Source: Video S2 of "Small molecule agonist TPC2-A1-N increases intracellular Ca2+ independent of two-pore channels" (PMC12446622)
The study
The authors test how TPC2-A1-N, a membrane-permeable small molecule described as an activator of the two-pore channel TPC2, affects calcium and sodium in cells with and without the endo-lysosomal channels TPC1 and TPC2.

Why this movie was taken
It belongs to a set (V1 to V4) following calcium inside the endoplasmic reticulum (ER). A mouse embryonic fibroblast (MEF) transiently expresses ER-GCaMP6-210 (white), a sensor in the ER lumen that is brighter when ER calcium is higher. The caption does not say whether this cell is wild type or TPC1/2 double knockout. Airyscan confocal, one panel, 37 °C, buffer with 2 mM calcium, one frame per 30 s, printed clock (min:s) 0:00 to 14:00. Stated protocol: untreated 0 to 2 min; 0.2% DMSO (solvent control) from 2:30; 20 µM TPC2-A1-N from 5:00; 2.5 µM ionomycin, a calcium ionophore, from 10:00 (label "Ionophore"). That the drug here is TPC2-A1-N is inferred from the protocol; the set may also include thapsigargin. Scale bar 5 µm.

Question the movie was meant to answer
Does the ER calcium signal change during each treatment, and if so when, where and how?

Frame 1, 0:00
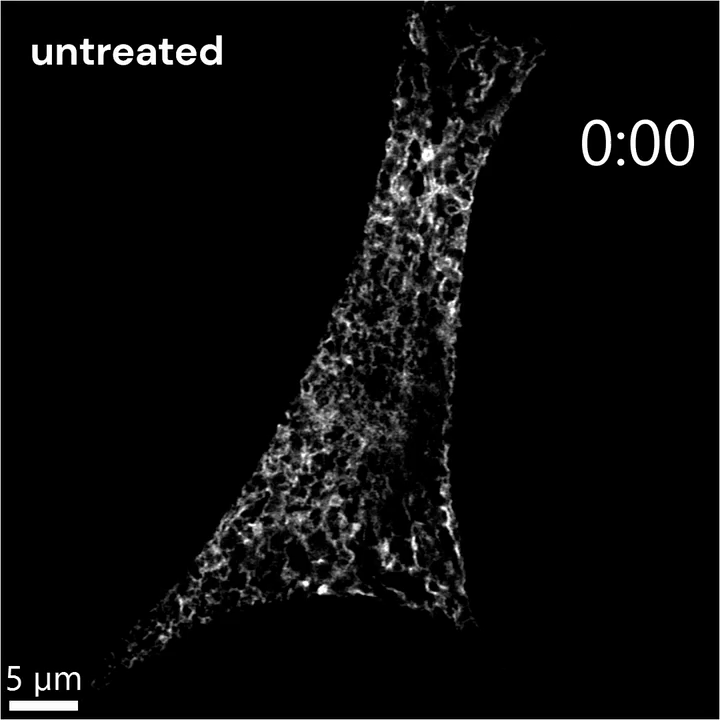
This fibroblast is holding a calcium store in its ER at rest: ER-GCaMP6-210 lights up a continuous mesh of tubules from the cell body into the tapering processes, so the lumen contains enough calcium for the sensor to report. In fibroblasts generally, SERCA pumps load the ER to hundreds of micromolar, against roughly 0.1 µM in the cytosol, and balance a steady leak. IP3 receptors can release the store, and STIM/Orai entry from the 2 mM calcium outside helps refill it. The sensor's low affinity (about 210 µM) suits this range, so it could show either a fall or a rise.

TPC2 sits on endosomes and lysosomes, not the ER. The test is therefore whether an agonist meant for those organelles also alters ER calcium, by organelle crosstalk or independently of TPCs; with the genotype unstated, this cell alone cannot separate these. DMSO controls for solvent. Ionomycin tests whether the sensor still responds, though with 2 mM calcium outside it could empty the ER or load it.

The tubules enclose open polygons, some probably occupied by other organelles, and the network is not fragmented. Brighter knots and the finer, hazier central mesh, perhaps ER over or under the nucleus, need not mean uneven calcium, since a single-wavelength signal also follows sensor amount and ER in focus. One frame cannot establish baseline stability.

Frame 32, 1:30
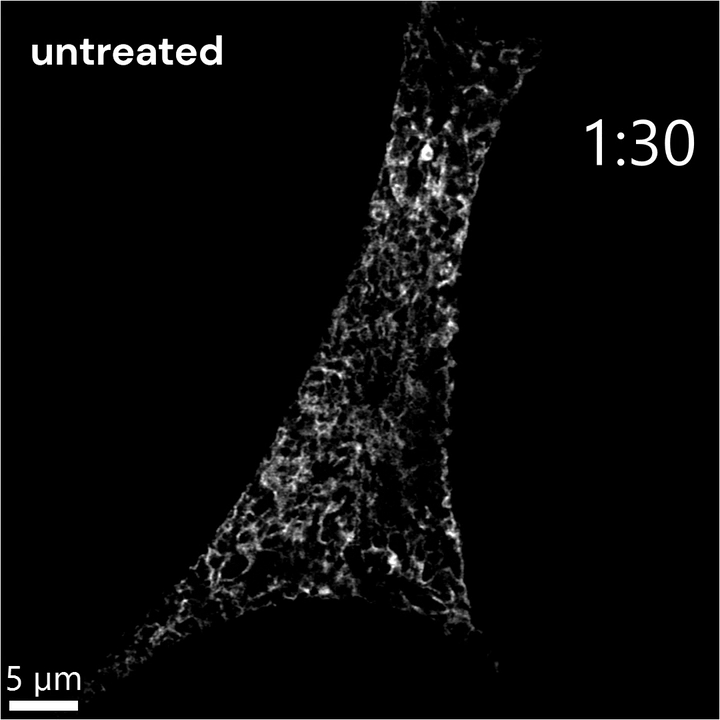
The untreated fibroblast's ER shows no wave, local emptying or abrupt release of calcium in these 90 seconds, but ER-GCaMP6-210 already declines: the cell-wide signal falls about 15%, while the mesh stays lit from the cell body to the processes. SERCA uptake is probably close to matching the leak. Bleaching is a likely cause of the decline, since three companion cells lose a similar 13 to 18% before any treatment; a small focus change or slow calcium loss would look the same. Any later drug effect has to be faster than this drift.

The ER's architecture changes too: tubules shift, and polygons open and close between time points while the cell outline barely moves. In other cells, motors on microtubules, tubule fusion by atlastins and moving organelles drive such remodelling, and probably do here. Local brightening or dimming therefore mostly reports ER moving in or out of a spot. One bright knot in the narrow part of the cell persists while its surroundings rearrange, perhaps a compact ER or sensor accumulation.

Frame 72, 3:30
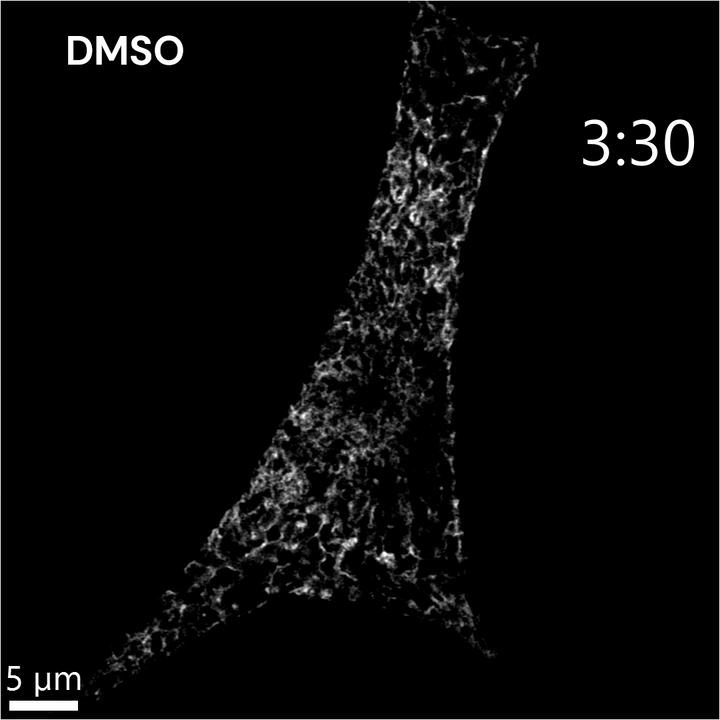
The fibroblast's ER shows no wave or local emptying when solvent arrives at 2:30, and its network still reports from the cell body to the process tips, so 0.2% DMSO triggers no abrupt calcium release. The decline is not flat, however. ER-GCaMP6-210 rises slightly at 2:30, then falls by about a fifth by 3:30, to some 70% of its starting level. This is somewhat faster than the untreated drift. The solvent exchange may briefly have shifted focus, with bleaching continuing underneath; a slow calcium loss cannot be excluded. Three companion cells lose about 11 to 12% over the same minute, so some decline under DMSO is usual.

Remodelling continues across the solvent change. Tubules re-form polygons, and the mesh thins beside one edge of the cell body, where ER has probably shifted or left the focal plane, since neighbouring tubules stay lit. The knot in the narrow part stays bright until 3:00, then shrinks and dims by 3:30. An isolated change like this fits a moving or out-of-focus structure better than store release.

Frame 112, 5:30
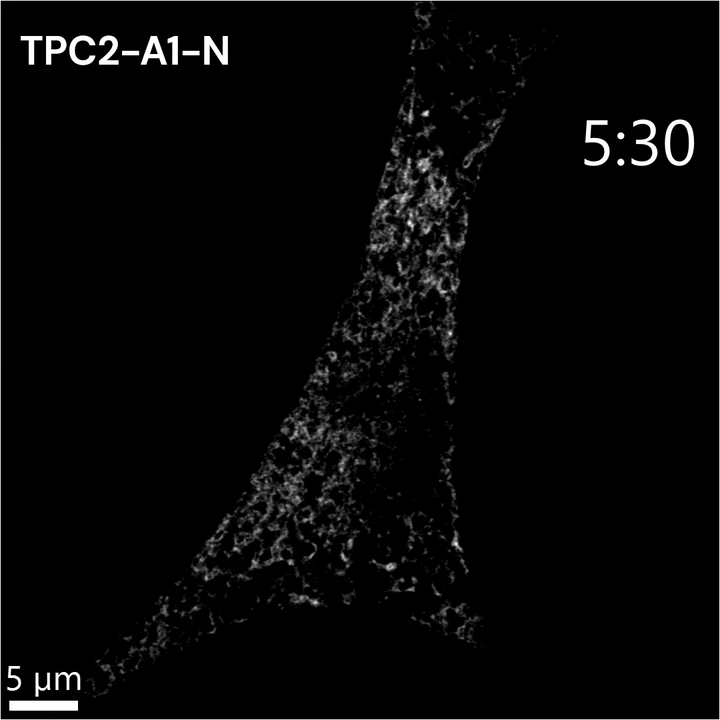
The fibroblast's ER is probably starting to lose calcium: between 5:00 and 5:30, just after TPC2-A1-N is added, ER-GCaMP6-210 falls by about a quarter across the cell body, narrow part and processes together. Under DMSO it had drifted down about 15% over the whole 90 s from 3:30 to 5:00, so the decline now runs several times faster. Dimming everywhere at once, with no visible wave front, would fit a store-wide rise in leak or fall in SERCA uptake, though a wave could pass unseen within 30 s. How a TPC2 agonist would do this is open: lysosomal calcium might trigger IP3 receptors, or the compound might act on the ER directly.

One time point is not proof, but three companion cells also lose signal faster in the same 30 s (15 to 35%). The far end of the narrow part also changes its edge and dims more than the rest, so a local focus shift on addition could contribute there. The ER-poor area beside the cell body was already widening by 4:30, so the drug did not start it. Tubules still enclose polygons, without gross fragmentation.

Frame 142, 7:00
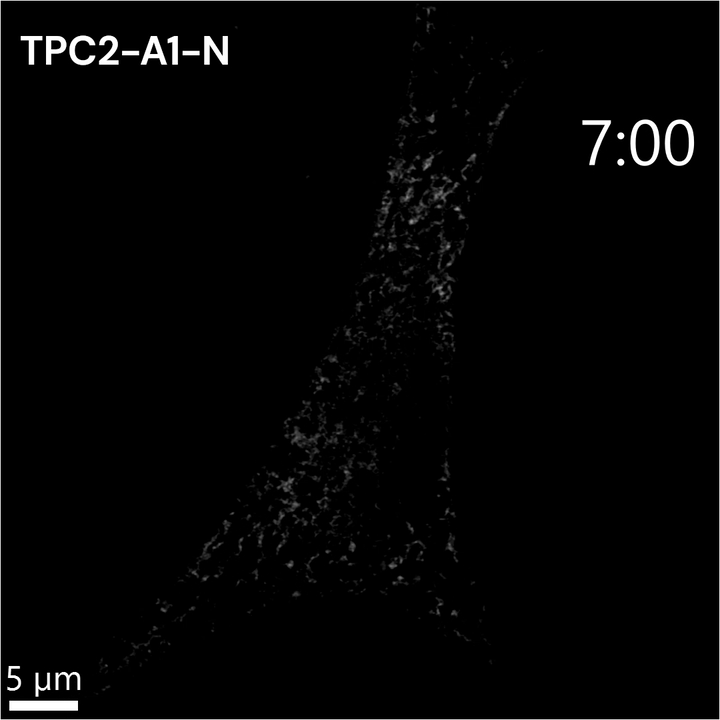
The fibroblast's ER is now steadily losing calcium under TPC2-A1-N: ER-GCaMP6-210 dims at each 30 s step from 5:30 to 7:00, leaving a faint remnant of the mesh in the cell body, narrow part and processes alike. The fall far exceeds the slow drift under DMSO, and tubules that remain visible are still sharply resolved, so bleaching at the earlier rate or a focus shift at addition no longer explains it well.

A gradual decline over minutes, with no front and no recovery, suggests a sustained imbalance between leak and uptake rather than one brief IP3-receptor burst. In other cells, blocking SERCA unmasks the leak and drains the store on this timescale; here the compound could slow SERCA or open a leak, directly or through lysosomal calcium. A pH effect on the sensor is also possible.

The mesh now looks broken into short pieces, probably because dim tubules fall below detection, though real fragmentation cannot be excluded.

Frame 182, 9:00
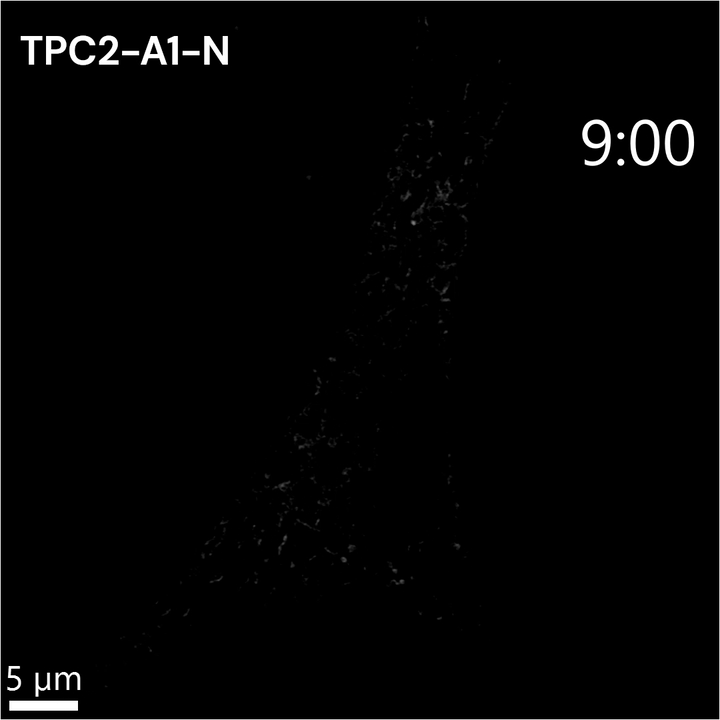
The fibroblast's ER goes on losing calcium with no sign of refilling: ER-GCaMP6-210 falls further at every 30 s step, from about 13% of its starting level at 7:00 to 3% at 9:00, when only faint scraps of the network remain. The processes and centre are almost dark, while the narrow part and outer cell body keep a little more signal. These areas were already brighter, so they probably hold more ER or sensor rather than a protected store.

In fibroblasts generally, a depleted ER opens Orai channels through STIM, and SERCA uses that entry to refill the store. With 2 mM calcium outside, four minutes without recovery suggests that uptake is impaired, a leak persists, or this entry never opens. The last is realistic: in HEK-293 cells the same dose of TPC2-A1-N emptied the ER within about 4 min, yet failed to trigger store-operated entry (PMC13462750). A single IP3-receptor burst now fits poorly. The frames cannot separate these causes or show a lysosomal trigger.

Near-darkness does not mean an empty ER, because this low-affinity sensor reports poorly well below 210 µM and the display cuts faint signal to black. The cell outline holds and the remaining segments are sharp, arguing against cell retraction or simple defocus.

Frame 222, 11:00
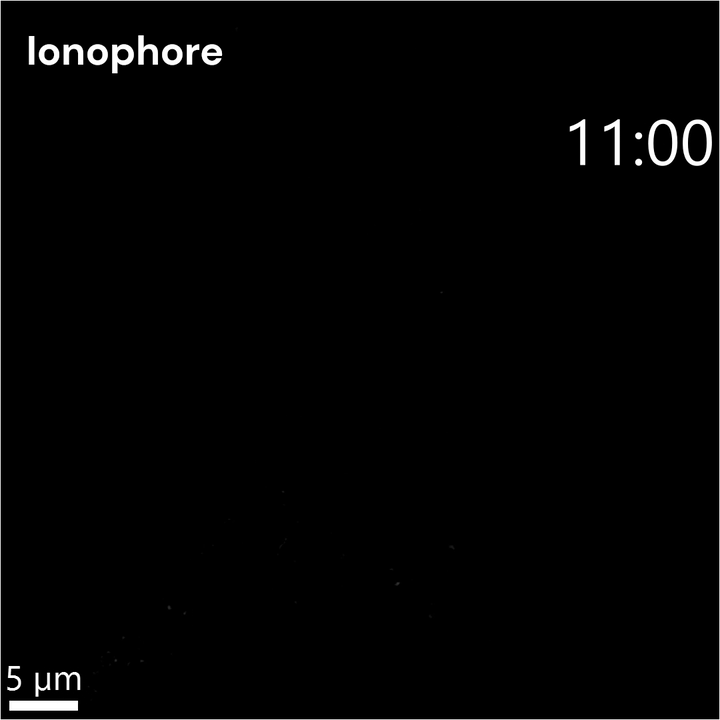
The fibroblast's ER loses its last reportable signal just after ionomycin arrives. From 9:00 to 10:00 ER-GCaMP6-210 keeps fading without recovery, from about 3% to 1% of its starting level; by 10:30 nothing is left anywhere in the cell, proportionally a sharper break than any preceding 30 s step. Ionomycin carries calcium across membranes, including the ER's, so it could discharge what was left without IP3 receptors. Because only about 1% remained and the display cuts faint signal to black, this small step is weak evidence that the compound had spared any store. Nearly all the visible loss came before the ionophore, and two companion cells went fully dark under TPC2-A1-N alone.

A few faint specks return by 11:00, mainly in the lower cell body and one process. They could be slight refilling, since ionomycin also admits calcium from outside, but a focus shift on addition followed by partial return would look similar and may have exaggerated the blackout. With the network invisible, these frames cannot show whether the ER itself stays intact.

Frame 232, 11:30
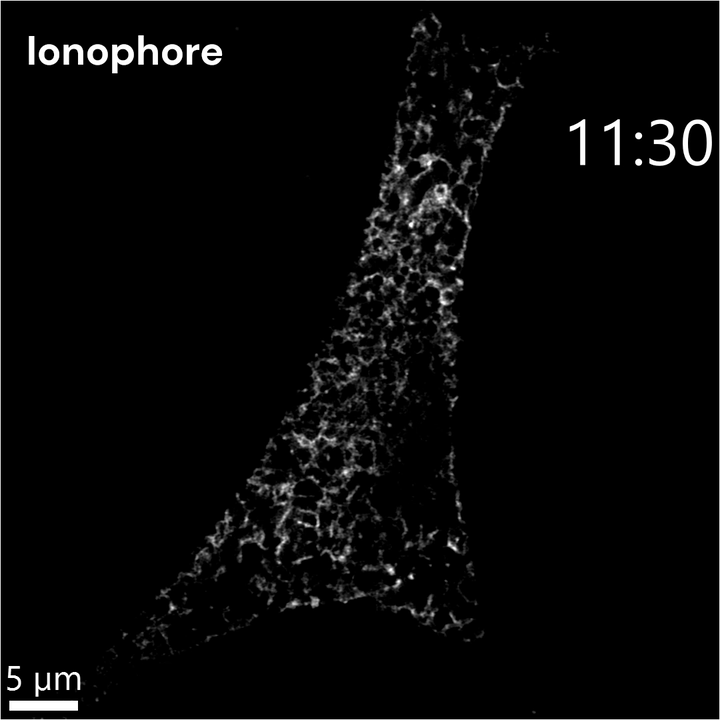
The fibroblast's ER abruptly refills with calcium: between 11:00 and 11:30, ER-GCaMP6-210 goes from a few specks to a mesh spanning the cell body, narrow part and processes, at about the level seen at 5:00, with no visible wave front at 30 s resolution. The process opposite the ER-poor side recovers least. Ionomycin also makes the plasma membrane permeable to calcium, so the 2 mM outside probably floods the cytosol and then enters the ER through the ionophore, or through SERCA if it still works. The refilling therefore doesn't show whether TPC2-A1-N had blocked SERCA.

The recovery shows that sensor and ER persisted through the dark period, so bleaching or sensor loss cannot explain most of the fading. It supports calcium loss, though ionomycin also exchanges protons, so pH may contribute. A return to focus is an unlikely cause: three companion cells also relight abruptly from black under ionophore, after delays of about 0.5 to 6.5 min.

Tubules again enclose polygons, arguing against earlier wholesale fragmentation; the ER-poor area beside the cell body remains.

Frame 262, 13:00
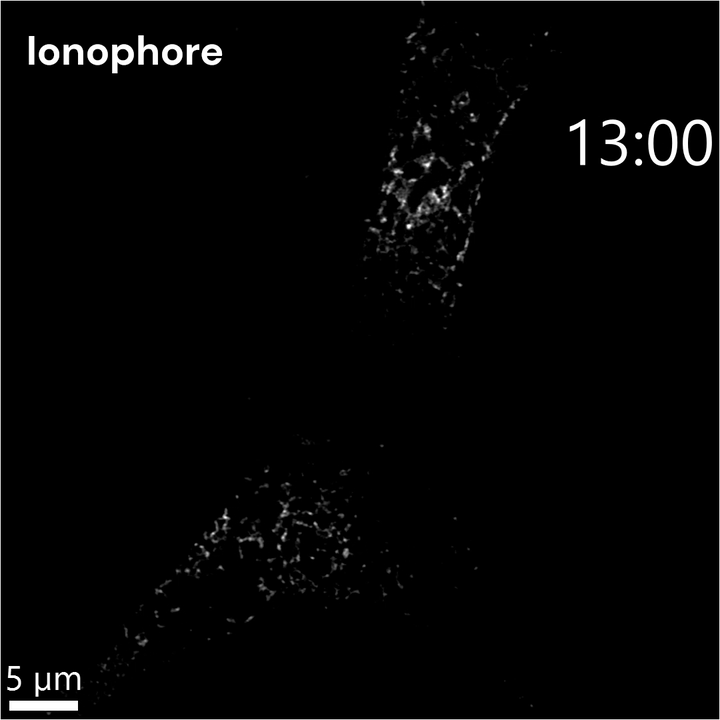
The fibroblast's ER stops remodelling, beads in place, then goes dark unevenly. From 11:30 to 12:30 the same tubules stay recognisable in the same positions, much more than before the ionophore, so movement has largely stalled. ER-GCaMP6-210 holds until 12:00; by 12:30 it has fallen by about a quarter, most beside the ER-poor area and in both processes, while surviving tubules gather into bright beads. By 13:00 a band across the whole cell body and the process on its ER-poor side are nearly dark, while the narrow part and the other process still show sharp segments.

This pattern fits a store-wide calcium loss poorly, because a connected lumen tends to even out calcium. Ionomycin can break ER into separate vesicles in neurons (PMC2668765), and high cytosolic calcium may do so here; isolated pieces could then empty or lose sensor separately. Two companion cells support this, with ER signal in rounded vesicles under ionophore before patches go dark. Beading in place argues against a focus shift by 12:30. By 13:00 the middle of the cell may also have left the thin optical section, through a change in cell height or adhesion.

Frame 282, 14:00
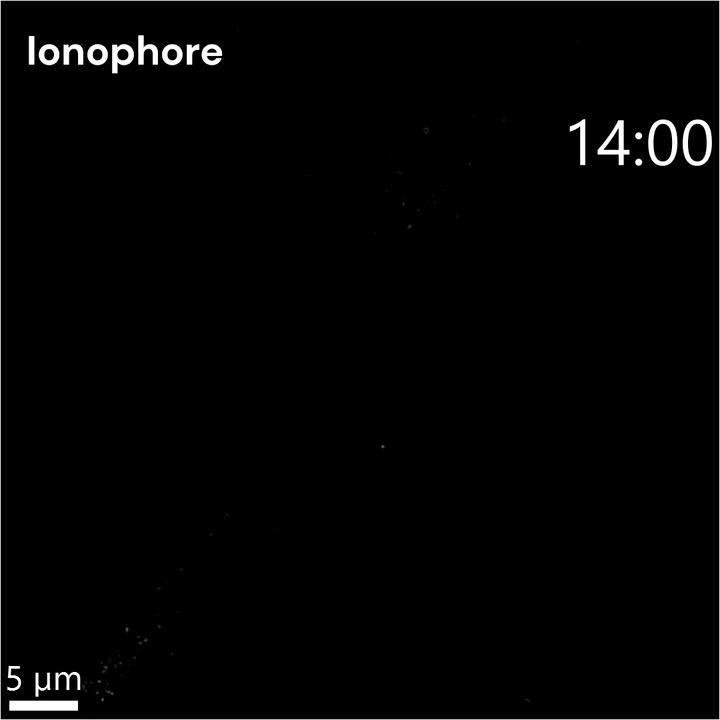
The fibroblast's ER loses nearly all its remaining reportable signal under ionomycin, and the dark zone spreads from the cell body toward the ends. By 13:30 ER-GCaMP6-210 has dimmed sharply in the narrow part and lower cell body, while the process opposite the ER-poor side hardly changes; by 14:00 only specks remain, mostly toward that process's tip. An ionophore acting everywhere need not empty a continuous store from the middle outward. Beaded, probably separated ER emptying or losing sensor piecemeal would give such an order, and a companion cell full of ER vesicles also darkens patch by patch. The cell lifting from the optical section remains possible. A tiny incomplete ring in the narrow part could be vesiculated ER, though one ring is weak evidence. Sensor loss from damaged cells is also possible, since no second recovery follows.

Overall, the clearest treatment-linked change is the cell-wide fall that begins between 5:00 and 5:30 with TPC2-A1-N. It is several times faster than the drift already present untreated and under DMSO, and it recurs in three companion cells. The ionophore phase, with its blackout, rebound and loss, gives no clean calcium floor, and this cell cannot show whether TPC2 is required.

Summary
A fibroblast's ER stores calcium as pumps, in general SERCA, balance a steady leak. From 0:00 to 5:00 this cell's ER-GCaMP6-210 stayed lit in a remodelling tubule mesh but drifted down by about 40%, with no abrupt release when DMSO arrived at 2:30; companion cells drift similarly, so bleaching probably contributes. After TPC2-A1-N, the signal fell several times faster from 5:30 across the cell body, narrow part and processes together, to about 13% of the start at 7:00 and 3% at 9:00, with no recovery by 10:00. A lasting excess of leak over uptake is the likeliest reading, though pH may have contributed. Under ionomycin the remnant vanished at 10:30, but a mesh about as bright as at 5:00 returned at 11:30, so the ER and its sensor had survived the dark period. Calcium probably entered from outside and reached the ER. The tubules then nearly stopped moving, looked beaded by 12:30, and went dark from the cell body outward, leaving specks at 14:00. ER fragmentation with piecemeal loss fits best, but focus and sensor loss cannot be excluded.

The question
The movie answers partly. Untreated (0:00 to 2:00) and DMSO (2:30 to 4:30) frames show a gradual decline, somewhat faster under DMSO, but no abrupt change. With TPC2-A1-N, the ER signal falls cell-wide from 5:30, without a visible wave front, at more than 50% per minute against about 15% per minute under DMSO. The same acceleration appears in three companion cells given the compound, which supports ER calcium loss. Ionomycin has mixed effects: blackout at 10:30, cell-wide rebound at 11:30, then uneven loss from 12:30 to 14:00, so it gives no clean calcium floor. How the compound acts, and whether TPC2 is needed, cannot be told from cells of unstated genotype; if any of the four is a knockout, the fall does not need TPCs.

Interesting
1. The ER refilled within 30 s at 11:30. Ionomycin may carry outside calcium into the store, or SERCA may still work. The rebound is clear and recurs in three companion cells, so focus is an unlikely cause, but the route is uncertain. Repeat in calcium-free buffer and with thapsigargin, with a calcium-insensitive ER marker.

2. The ER did not visibly refill under TPC2-A1-N despite 2 mM calcium outside. The compound may slow SERCA, open a lasting leak or prevent store-operated entry, as reported in HEK-293 cells (PMC13462750). I am confident of the sustained fall, less of its mechanism. Washout, SERCA activity assays, IP3-receptor blockade and double-knockout cells would help, with cytosolic calcium imaged alongside.

3. The ER stopped remodelling after the ionophore and beaded in place at 12:30, before the cell body darkened ahead of one process. High cytosolic calcium may have fragmented the ER, so that separate pieces emptied or lost sensor independently. Confidence is moderate: in two companion cells the ER signal returned as rounded vesicles, but the final darkening here could include loss of focus. A calcium-insensitive luminal marker with photobleaching recovery would test continuity.

